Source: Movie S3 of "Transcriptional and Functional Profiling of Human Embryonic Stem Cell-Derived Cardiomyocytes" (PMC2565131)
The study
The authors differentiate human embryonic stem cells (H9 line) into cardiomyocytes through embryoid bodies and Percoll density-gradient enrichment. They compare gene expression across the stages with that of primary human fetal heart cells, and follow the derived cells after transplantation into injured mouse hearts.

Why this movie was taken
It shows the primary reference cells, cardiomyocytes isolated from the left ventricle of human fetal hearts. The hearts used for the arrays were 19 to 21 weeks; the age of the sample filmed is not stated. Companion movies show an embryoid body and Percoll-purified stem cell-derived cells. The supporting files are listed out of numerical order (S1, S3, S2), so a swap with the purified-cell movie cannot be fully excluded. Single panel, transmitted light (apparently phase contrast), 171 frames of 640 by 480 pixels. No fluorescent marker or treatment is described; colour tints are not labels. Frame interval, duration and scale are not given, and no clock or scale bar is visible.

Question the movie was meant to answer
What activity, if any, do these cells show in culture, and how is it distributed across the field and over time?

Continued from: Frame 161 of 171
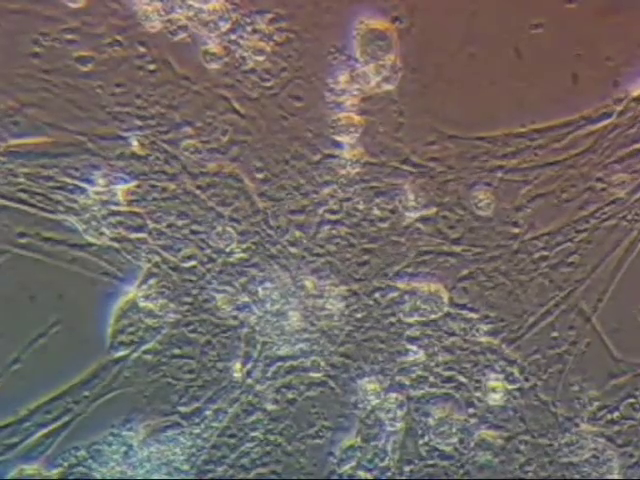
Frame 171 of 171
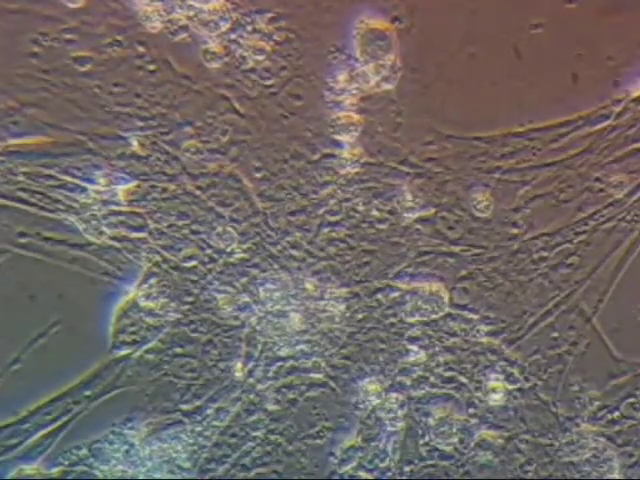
The sheet finishes relaxing from its early third contraction, and the left half completes its late inward return. The curved left margin and the central patch move back to near their resting places, mostly by about frame 168. The boxy clump adds the last part of its own return and stops. The upper right rounded cells slip back from their overshoot.

Right-then-left release has now followed every contraction, even after the shortened rest, so it depends on fixed properties of the tissue more than on the rhythm. Regions that stay active for different times fit, and so does slow viscoelastic recoil.

No fourth contraction begins. The last early beat started 15 frames after the clump was half returned, and only 13 have passed here, so its absence says nothing about the rhythm. Overall, the film shows three contractions at uneven intervals, after one already under way at the start. They begin together across the sheet, are largest in the right half and release in a fixed order. That supports spontaneous beating, but leaves the pacemaker, motor locations and electrical coupling unresolved.

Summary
Cells from human fetal left ventricle form a crowded sheet tethered by taut strands, and this sheet very probably beats spontaneously. Filming began in a contraction that was just ending; the cells relaxed through about frame 20 and rested. Full contractions then began at frames 42, 94 and 134. Each brought the tissue between central patch and boxy clump to about 5% below its resting length, peaking near frames 58, 109 and 148. The clump was half returned at about frames 67, 119 and 158.

Movement starts within about two frames across the field but ends in a fixed order: upper right first, then the clump, then the patch and left margin, over about 10 frames. The left margin moves outward in each contraction and returns last. No fourth contraction began by frame 171.

In heart muscle generally, an action potential triggers calcium release and sarcomere shortening, then calcium reuptake permits relaxation. That probably drives this cycle, with stretched strands and matrix helping to restore the sheet. Calcium, voltage and force were not measured, and many moving cells may be passive.

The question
The movie largely answers it. Three complete contractions, and the end of an earlier one, repeat the same movements in the same regions while debris on the bare substrate stays still. Timing is uneven, with onset intervals of 52 and then 40 frames; the rate in real time is unknown. Movement is largest in the right half, where the clump travels about a quarter of a rounded cell's width. The patch moves over half as far and the left margin about 40% as far; the upper cell mass moves least. Motion cannot show which cells contract, where beats begin or whether the sheet is electrically coupled. The companion film labelled as purified stem cell-derived cells shows a compact rounded aggregate, unlike this spread sheet, but that does not exclude a file swap.

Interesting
1. The last interval shortened by 12 frames, yet each contraction lasted about 21 frames at half height and reached similar depth. Pacemaker depolarization or arriving impulses may vary independently of twitch duration. In mouse ventricular cultures the starting site switches often [PMC9541716]. Confidence is moderate, given three beats and unknown frame timing. Longer timed recordings with voltage and calcium dyes, with and without the pacemaker-current blocker ivabradine, would test this.

2. Contraction starts nearly together but release is staged, in the same order each time. In stem cell-derived heart sheets, relaxation also spreads from one region, attributed to faster calcium uptake there [PMC7511828]. Viscoelastic recoil is an alternative. Confidence is high in the order, low in the cause. Calcium and traction-force mapping would separate these.

3. In each relaxation the upper right cells overshoot their resting place toward the fan, then slip back, while the left margin is still held outward. Several contracting groups may pull against one another, with those at the fan and lower left letting go last. Confidence is moderate. Cutting strands by laser, plus troponin and vimentin staining, would show which strands pull and what cells they contain.

